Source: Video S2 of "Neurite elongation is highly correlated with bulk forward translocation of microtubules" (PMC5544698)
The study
The authors use time-lapse phase contrast, DIC and fluorescent speckle microscopy to track microtubules, mitochondria and other material in the distal axon and growth cone of cultured chick sensory neurons and Aplysia bag cell neurons.

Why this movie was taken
It films phase-dense material and microtubules in the same untreated neuron, a chick embryo (day 10-11) dorsal root ganglion sensory neuron cultured on laminin/poly-ornithine. Left ("Chick, Phase"): phase contrast, showing axonal material by its refractive index. Right ("MT"): microinjected rhodamine tubulin, filtered to bring out speckles on microtubules. The top strips are the movie; the large panels below are the matching kymographs (position across, time running downward), which are still images of the whole recording and not cell structures. In the phase kymograph, dark objects appear to be shown bright. The axon runs horizontally with the growth cone to the right. Images every 6 s, 14:54 min in total, with a printed m:s clock. Scale bar 10 µm.

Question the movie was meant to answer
How, if at all, do microtubule speckles and phase-dense material move along the axon and in the growth cone, and how does any movement compare with the behaviour of the neurite tip?

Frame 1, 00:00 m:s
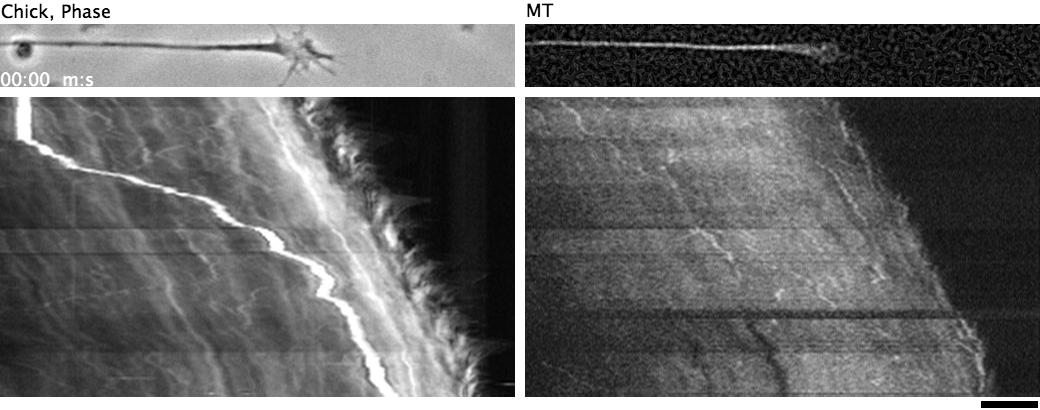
A chick sensory axon is poised to extend on laminin, its shaft ending in a spread growth cone with several filopodia. In growth cones generally, actin polymerization pushes out the filopodia and leading edge, myosin II pulls on the actin network, and adhesion to laminin lets that force draw the neurite forward. Microtubules stiffen the shaft and serve as tracks for kinesin- and dynein-driven organelles. Here the rhodamine-tubulin signal runs continuously along the shaft, then spreads and fades in the growth cone, leaving the filopodia without clear signal. This fits a microtubule-rich central domain behind an actin-rich periphery.

Speckles mark fixed spots on the microtubule lattice, so they can separate two ways of lengthening. If microtubules only add subunits at their tips, speckles in the shaft should stay put; if the framework itself is carried or stretched forward, they should advance. Phase-dense material, probably including mitochondria and other organelles, tests whether the rest of the cytoplasm moves too. A large, round dense body sits on the proximal shaft, but its identity is uncertain. One frame cannot show motion, though the kymographs of the whole recording already contain forward-slanting tracks behind an advancing tip.

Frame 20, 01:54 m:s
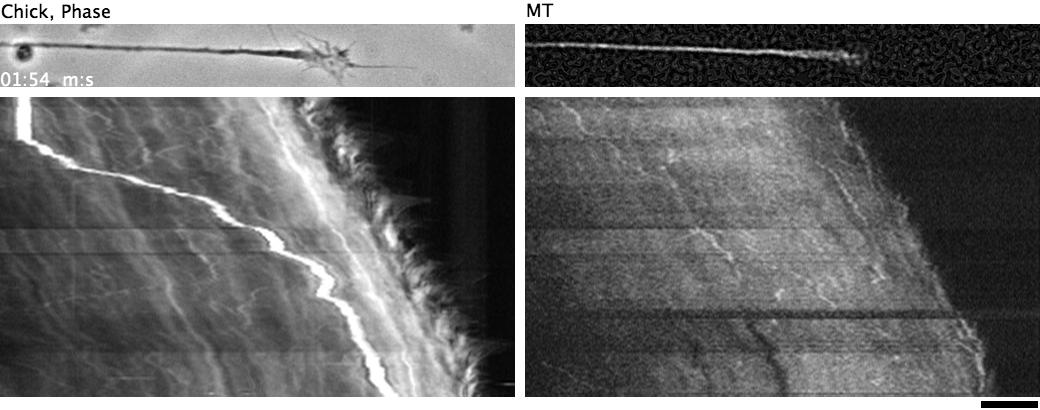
The axon is elongating, and its microtubule-rich core keeps pace with the growth cone. The neck of the growth cone and the leading edge of the tubulin signal each advance about 4–5 µm in just under two minutes. The tubulin-rich domain, spread at the start, becomes narrower and more aligned with the shaft, as expected when the neck consolidates into new axon. Material in the margin moves the other way: between about 00:12 and 00:42 a phase-dense band slips back roughly 1.5 µm toward the oncoming neck. That is what retrograde flow would produce; in growth cones generally, actin flows rearward in the periphery while microtubules advance behind it (PMC6275320). One filopodium still extends more than 10 µm ahead without detectable tubulin, so actin polymerization probably drives it.

A moving front alone could reflect either tip assembly or forward transport of existing microtubules. Individual speckles are hard to follow in the strip, but in the kymographs a tubulin track on the proximal shaft and a dense track in the distal axon both advance near 2 µm/min, favouring bulk advance, probably as the growth cone pulls on the axon. The large round body stays put, so it is not moving with that material. It may be stuck to the substrate or lie outside the axon, making it a poor marker of cytoplasmic flow.

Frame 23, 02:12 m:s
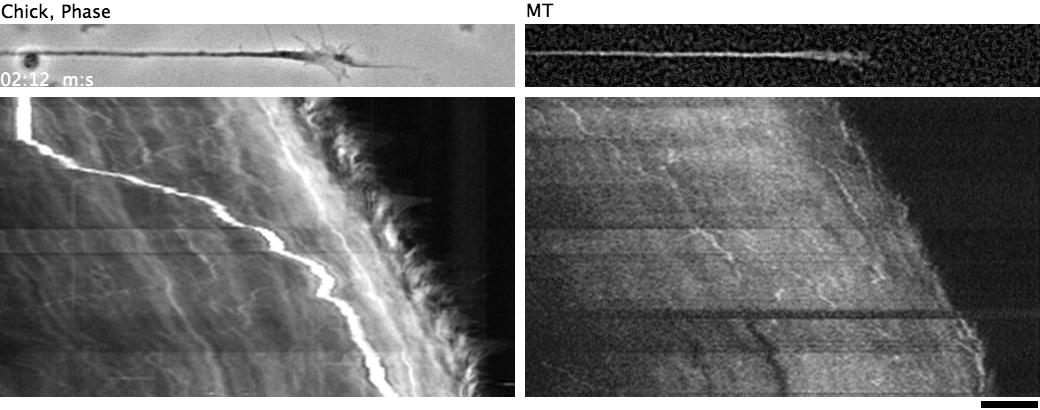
The proximal axon abruptly swings about 1–1.5 µm sideways between 02:06 and 02:12, while the growth cone stays almost in line. The tubulin signal swings with the phase-dark shaft, so the microtubule bundle moves as a mechanical unit with the neurite. Background debris holds still, which argues against stage drift. An adhesion probably gave way, letting a shaft under tension settle on a new line; in cultured sensory neurons, growth cone pulling and axonal contractility both supply such tension.

The large round body shifts sideways with the shaft and also moves about 1 µm toward the growth cone, just where its kymograph track turns from vertical to slanted. That corrects the earlier note: it is no longer stationary and is probably coupled to the axon, having perhaps been anchored until now. Its upcoming track is much steeper in speed than its neighbours' or the tip's, so it still cannot report bulk flow. The sideways jump itself says nothing about forward microtubule transport.

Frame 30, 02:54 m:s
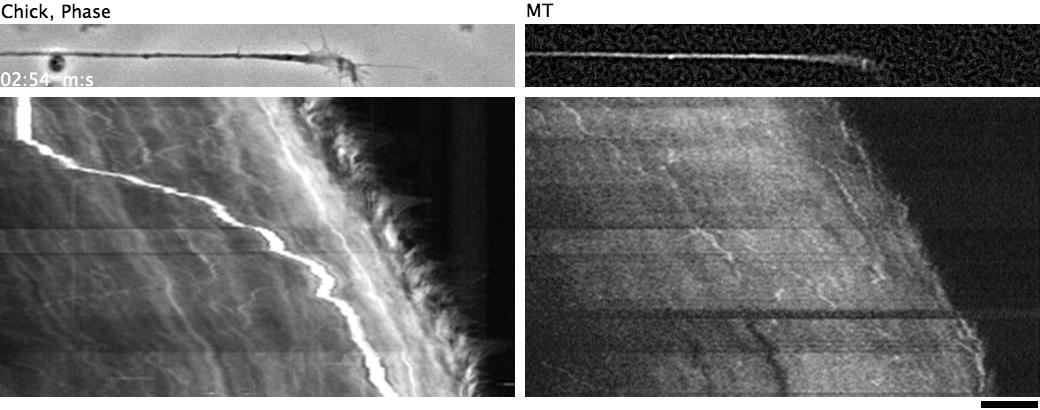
The axon keeps carrying its contents forward while the growth cone reshapes at the tip. A small phase-dense bump on the mid-shaft creeps about 0.7 µm toward the tip in 42 s, roughly 1 µm/min. By 02:54 it coincides with a bright tubulin spot, which lies on a forward-slanting track in the tubulin kymograph. Microtubules and cytoplasm there are probably advancing together, though the bump could be a local thickening rather than an organelle.

The large round body moves quite differently. It covers about 4.5 µm in two jumps of roughly 1.5 µm, separated by slow creep. With its halo and its place beside the shaft, it probably rides on the axon's outside, perhaps intermittently coupled to the cortex; motor involvement is uncertain.

Meanwhile the growth cone folds its fan toward one side, and the tubulin front bends with it while gaining about 2 µm at most. Asymmetric actin-based traction could explain this, with flexible microtubules following.

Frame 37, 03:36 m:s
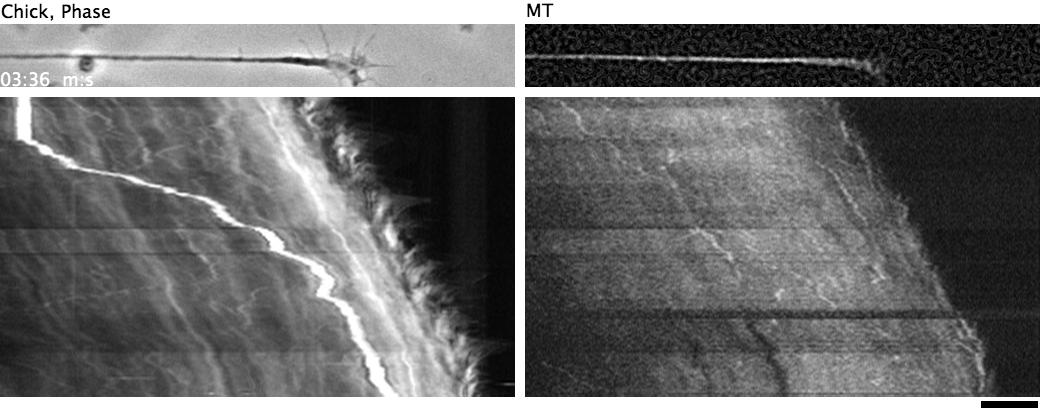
The growth cone reorganises its actin-rich margin more than it advances. The fan that had folded to one side reopens with several new filopodia on both sides, while the long leading filopodium, still extended at 03:24, has withdrawn by 03:36. This is probably local switching between actin assembly and retrograde flow. Tubulin gathers into a narrower bundle that still curves toward the formerly folded side, its front gaining only about 1–1.5 µm, so the core does not follow each filopodial change.

Behind the cone, phase-dense material in the distal axon advances about 1.8 µm in these 42 s, so bulk movement continues. A small side filopodium on the shaft stays in place, probably because it is held by the substrate, so it cannot report how fast the interior moves.

The large round body swings from one side of the axon onto the shaft, stalls there from about 03:12 to 03:30, then drops back and jumps about 2.5 µm. That strengthens the case for something loosely tethered outside the axon. It averages roughly 7–8 µm/min, well above the bulk.

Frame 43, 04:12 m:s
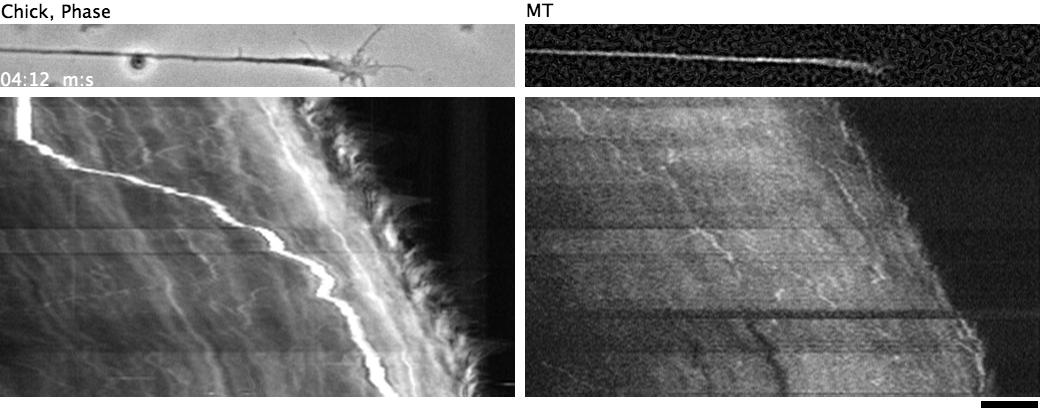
The shaft-side round body now makes a sustained forward run while the tubulin front gains under 1 µm. It covers about 9 µm in 36 s, peaking near 20 µm/min from 03:42 to 04:00 and then slowing below 10 µm/min. Material inside the distal axon advances about 1.4 µm over the same interval, near 2 µm/min, past a side filopodium that keeps its place on the shaft and is probably anchored to the substrate. The body is therefore probably pulled by something separate from the slow framework, perhaps a motor-linked attachment through the membrane. Its earlier stop-and-go jumps are not its only mode.

Around 03:54–04:00 the proximal axon swings sideways again by nearly 1 µm. Tubulin moves with it, as does the round body slightly, supporting a mechanical link to the neurite; its slowing soon after may be coincidence.

The growth cone sends out a new curved leading filopodium from about 04:00, without clear tubulin. Probing by the actin margin thus still runs ahead of microtubule advance.

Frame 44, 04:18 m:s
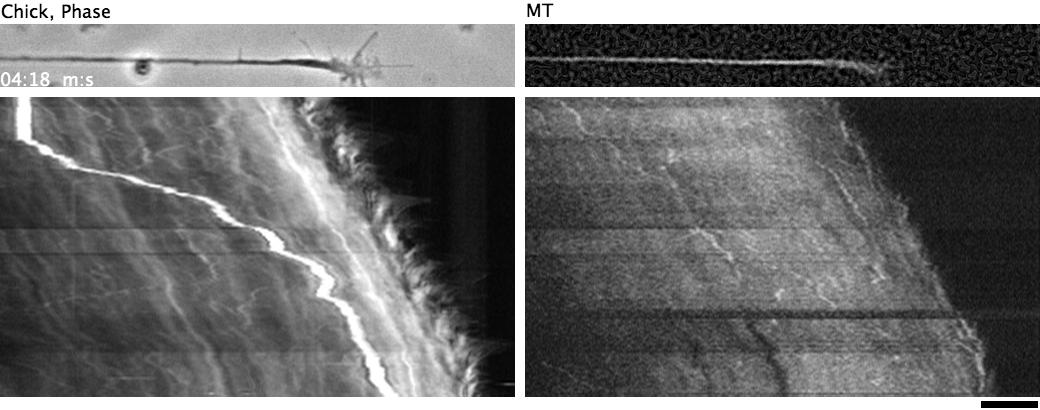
The proximal axon snaps sideways within 6 s, by roughly 1.5 µm where it enters the field. The shift shrinks to about 0.5 µm by mid-shaft and is barely detectable at the growth cone, so the neurite pivots about its adherent distal end while background debris stays still. This probably reflects release of an adhesion behind the field or a tug from further back. The shaft stays taut and a slight mid-shaft kink straightens, as expected of a cable under tension. The tubulin signal makes the same swing, so the microtubule bundle again moves with the whole shaft.

The round body is carried sideways by nearly 1 µm and gains about 1 µm toward the tip, near 9 µm/min. It thus keeps its slowed pace, with no clear jump or stall triggered by the swing.

The growth cone's curved leading filopodium straightens without lengthening, and the tubulin front gains nothing measurable. This jolt is lateral mechanics, not evidence for forward microtubule transport.

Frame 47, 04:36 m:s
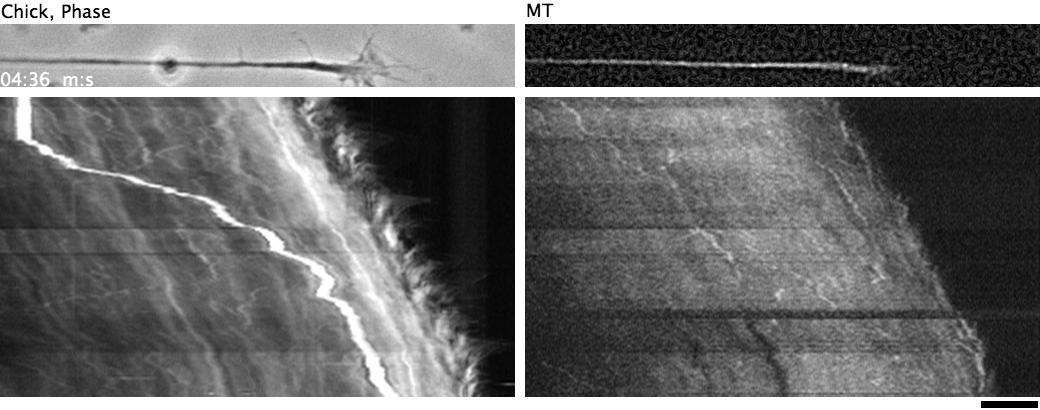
The round body speeds up again and then brakes while the axon's contents keep to their slow pace. It gains about 4.5 µm in 18 s, starting near 20 µm/min and falling to about 10 µm/min as it swings from beside the shaft onto it. It also stalled when it lay over the shaft around 03:12–03:30, so its position around the axon may affect its coupling or drag, although two cases prove nothing. Dense tracks in the distal axon continue forward at roughly 2 µm/min, whereas the shaft's side filopodium does not move with them. The body is thus again driven by something other than the bulk cytoskeleton, and the filopodium is probably fixed to the substrate.

At the growth cone, the curved neck partly straightens, and the tubulin bundle becomes straighter and tighter with it, its front gaining about 1 µm at most. The neck forms a small peak at the base of a side filopodium, probably a local tug by its actin core. Forward filopodia now probe about 2 µm farther, without clear tubulin, so actin exploration continues to lead.

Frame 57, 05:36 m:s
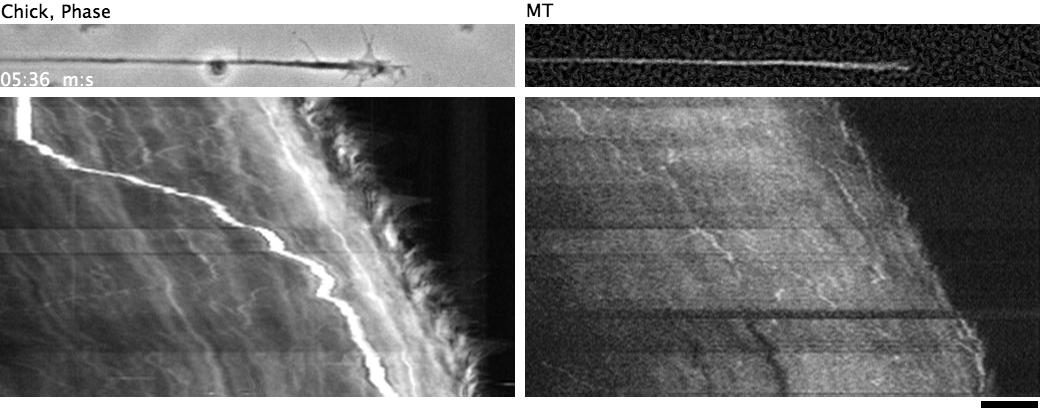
The microtubule-rich core now pushes deeper into the growth cone. The tubulin front gains about 3–4 µm in a minute, more than in the preceding minutes, and the neck advances by perhaps 1–2 µm. By 05:36 the tubulin bundle reaches a compact phase-dense knot within the growth cone, so microtubules and other cytoplasm are probably filling the central domain together. Dense material in the distal axon and a tubulin track on the shaft advance only about 2 µm, so the front outruns the bulk here. Tip assembly, or stretching of the distal bundle, could supply the difference.

The actin margin takes a separate course: a curved filopodium shoots ahead around 05:06, hooks, and withdraws about 5 µm by 05:36 without clear tubulin. The core therefore advances while its leading probe retracts.

The round body covers about 8.5 µm, fastest near 20 µm/min around 05:00, then nearly stops after 05:24. That halt comes as it drops off to the shaft's side, weakening the earlier idea that lying over the shaft slows it. The body again outpaces the axon's contents, while the shaft's side filopodium stays where it was.

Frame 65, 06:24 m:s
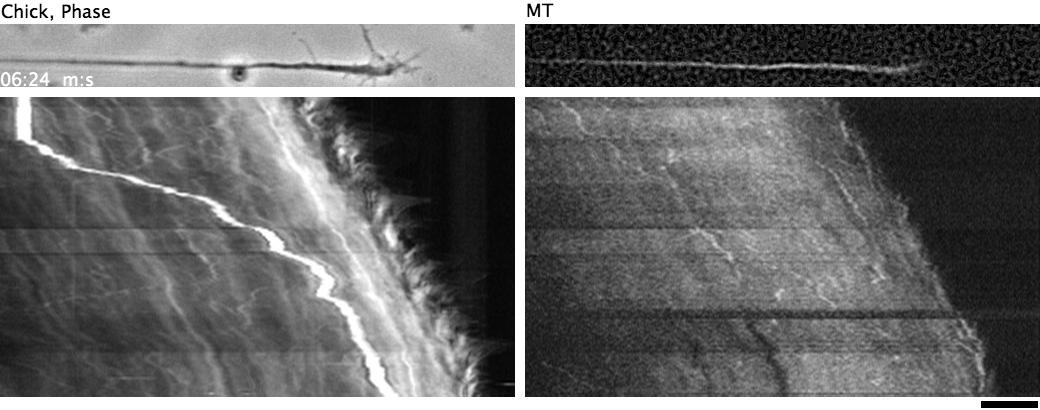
The growth cone begins converting part of its spread central region into axon. Little changes in its outline until about 06:06. The dense neck then narrows and extends forward by roughly 2 µm by 06:24, while the growth cone becomes more compact. The tubulin front gains about 1–1.5 µm, mostly late, so bundled microtubules and other cytoplasm are probably being drawn together as the actin margin remodels. Forward filopodia probe about 2 µm farther, without clear tubulin.

Behind it the bulk moves more evenly: a dense track in the distal axon advances about 1.6 µm in these 48 s, near 2 µm/min, including the time when the cone looks unchanged.

By 06:18–06:24 the shaft near the round body takes on a shallow bend, and the tubulin bundle bends with it. A brief loss of tension, or a tug from the body, could explain this. The body resumes moving, at about 3 µm/min until 06:00, then about 7–8 µm/min as it swings onto the shaft by 06:18, before dropping off its side again. Moving fastest while crossing onto the shaft further weakens the idea that this position slows it.

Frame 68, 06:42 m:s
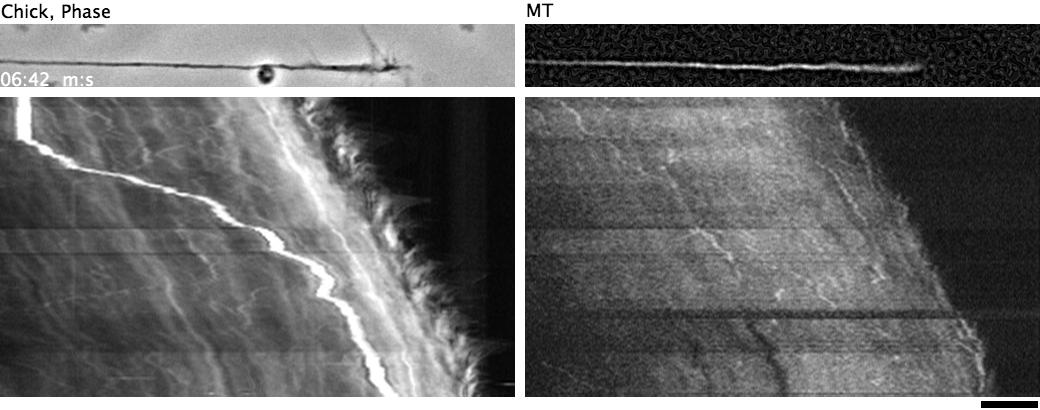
The axon's contents keep edging forward over these 18 s, though the growth cone's dense centre ends about where it began and the tubulin front gains at most about 1 µm. The phase focus changes between 06:30 and 06:36, so the apparently thinner shaft and more compact growth cone cannot be read as further consolidation, and the fading of filopodia cannot be read as withdrawal.

A small, dense particle is now distinct in the distal axon, just behind the growth cone, and is probably a mitochondrion or another organelle. It lies on the strong phase kymograph track that slants forward, and that track gains about 0.9 µm here. Its long-run rate, near 2 µm/min, is similar to the tip's. This is a better candidate marker of cytoplasmic advance than the round body.

The round body leaps about 3 µm by 06:30, near 30 µm/min, then slows to roughly 8 µm/min. It thus remains intermittently driven and far faster than bulk material.

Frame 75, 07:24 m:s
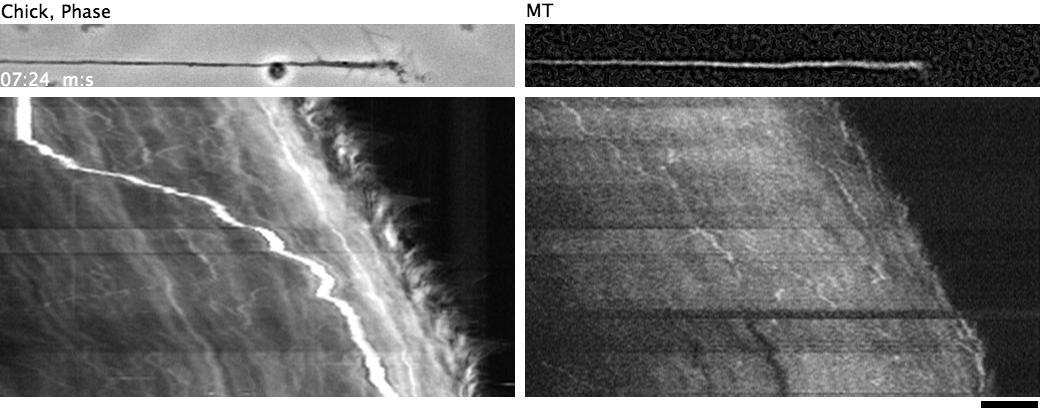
The shaft's contents keep moving forward while the growth cone remodels its margin. The dense particle in the distal axon advances about 1.5–2 µm in 42 s, tracking the slanted line in the phase kymograph, while the tubulin front gains nearly 1 µm and the cone's dense centre moves less. The particle is closing slightly on the tip, so material may be briefly compacting behind it, or the particle may be making some headway of its own.

Farther back, a bright tubulin spot on the mid-shaft advances about 3 µm over much the same time, beside a small phase-dense spot, and forms one of the clearest forward-slanting tracks in the tubulin kymograph. Microtubules and other cytoplasm are probably moving together there, which argues for carriage of the existing lattice rather than growth at the tip alone.

A fine, side-directed filopodium present from 06:48 to 07:00 is lost by 07:12. A thicker, irregular protrusion then grows from the same side, reaching about 4 µm beyond the centre by 07:24, mostly without tubulin. The shallow bend beside the round body straightens, in both phase and tubulin, suggesting restored tension. The body gains only about 2 µm, then stalls.

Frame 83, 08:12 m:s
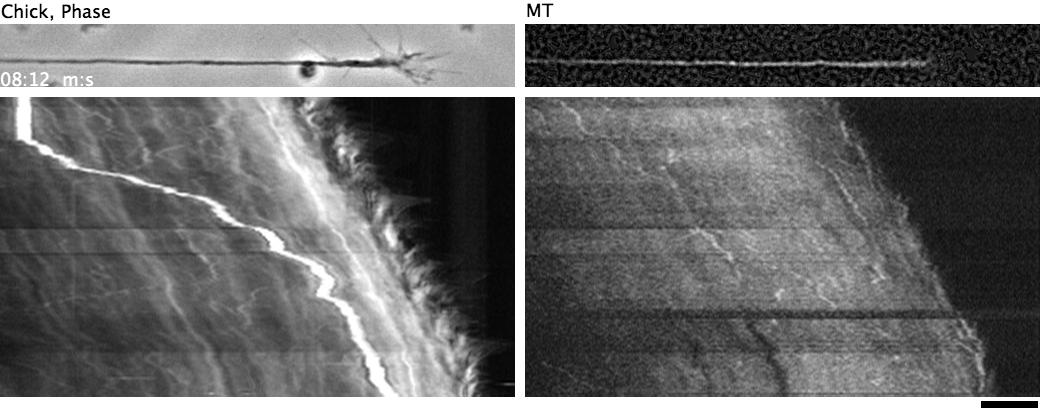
The axon keeps advancing as one piece while the growth cone rebuilds its margin. The dense particle in the distal axon moves about 2 µm in 48 s, and a bright tubulin spot on the mid-shaft, with a phase-dense spot beside it, advances by about 2–2.5 µm, near 3 µm/min. Matching motion of separate markers well apart along the axon makes independent organelle transport, left open in the last note, less likely and bulk movement more so, now with direct support from the tubulin channel. A side filopodium just behind the cone shifts forward less, by roughly 0.5–1 µm, perhaps because adhesion holds its outer part back.

The tubulin front gains about 1 µm and the growth cone's dense centre less, so some material may still be compacting behind a slowed tip. The one-sided protrusion becomes a thick branch by 07:42, then gives way by 08:06–08:12 to a broad, more symmetric fan of filopodia without clear tubulin, suggesting that actin-driven probing spreads in several directions.

The round body barely moves until 07:42, then runs about 5 µm at near 10 µm/min, again outpacing the bulk.

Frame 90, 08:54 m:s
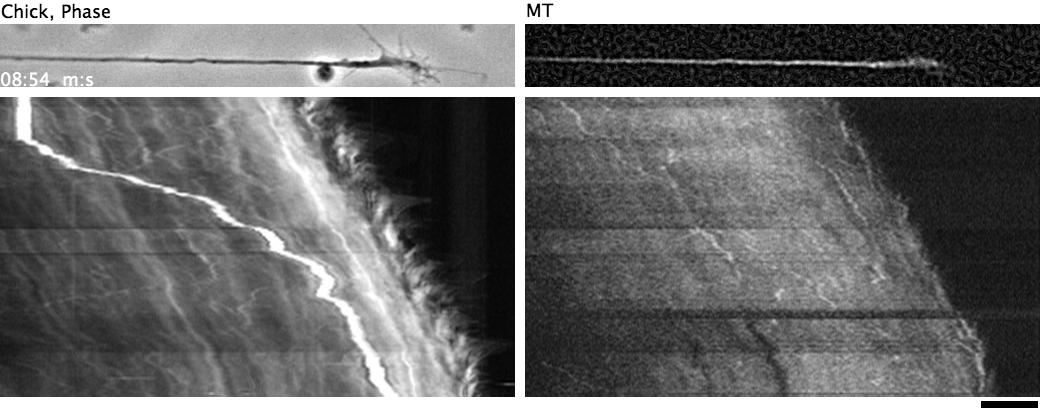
The growth cone core moves forward again as the actin margin refocuses. The broad fan persists until about 08:24, then folds to one side by 08:36. Over the same step the dense centre pushes roughly 2–3 µm into it, and the tubulin front gains about 2 µm by 08:54, becoming looser and bending slightly toward the folded side. Bundled microtubules and other cytoplasm are probably drawn together into the region where traction is concentrated, though tip assembly could contribute. The dense particle in the distal axon gains about 1.6 µm, close to the front's advance, so shaft contents and core now move at similar rates.

A fine filopodium appears by 08:42 and reaches about 10 µm ahead of the tubulin front by 08:48, without detectable tubulin, so it is probably actin-driven. The side filopodium behind the cone holds its place meanwhile, so the axon's interior slides past a surface attachment.

By 08:54 the mid-shaft lifts into a faint bump, the bundle's first slight departure from a straight line here. The round body covers about 3 µm, with jumps around 08:18–08:24 and 08:48–08:54, remaining less steady than the framework.

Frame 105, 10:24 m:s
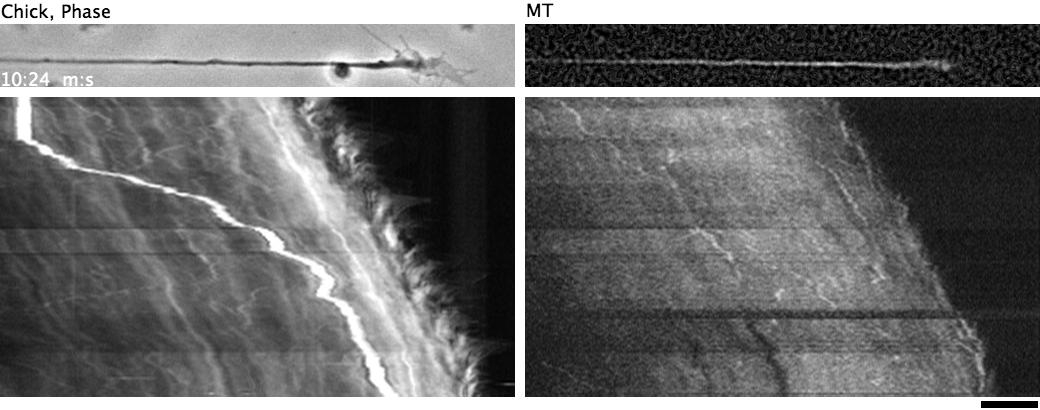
The distal axon moves forward as one piece while the leading margin repeatedly reorganises. The dense particle behind the growth cone advances about 3 µm in 90 s, the tubulin front about 2.3 µm, and a side filopodium behind the cone, stationary before, is now carried about 2.4 µm. The small mid-shaft bump also travels about 2.5 µm, and by 09:18 the tubulin bundle follows its curve. Organelle, surface and microtubules thus all move near 1.6–2 µm/min, as expected of bulk advance.

Against this slow stream, a dense particle in the proximal shaft runs toward the cell body, about 18 µm between 09:30 and 10:18. At roughly 22 µm/min it falls in the range of fast motor transport (0.1–1 µm/s, PMC3823856), so it is probably cargo moved by dynein, using as tracks the microtubules that are themselves drifting forward.

The side-folded fan reopens by 09:12, then concentrates into a compact knot with a forward filopodium by 09:24–09:36. By 10:12–10:24 a thin veil with fine filopodia has spread ahead without clear tubulin, probably built by actin assembly. The round body slips back about 1 µm, stalls until at least 09:54, then advances as it crosses to the opposite side of the shaft by 10:12, returning by 10:24.

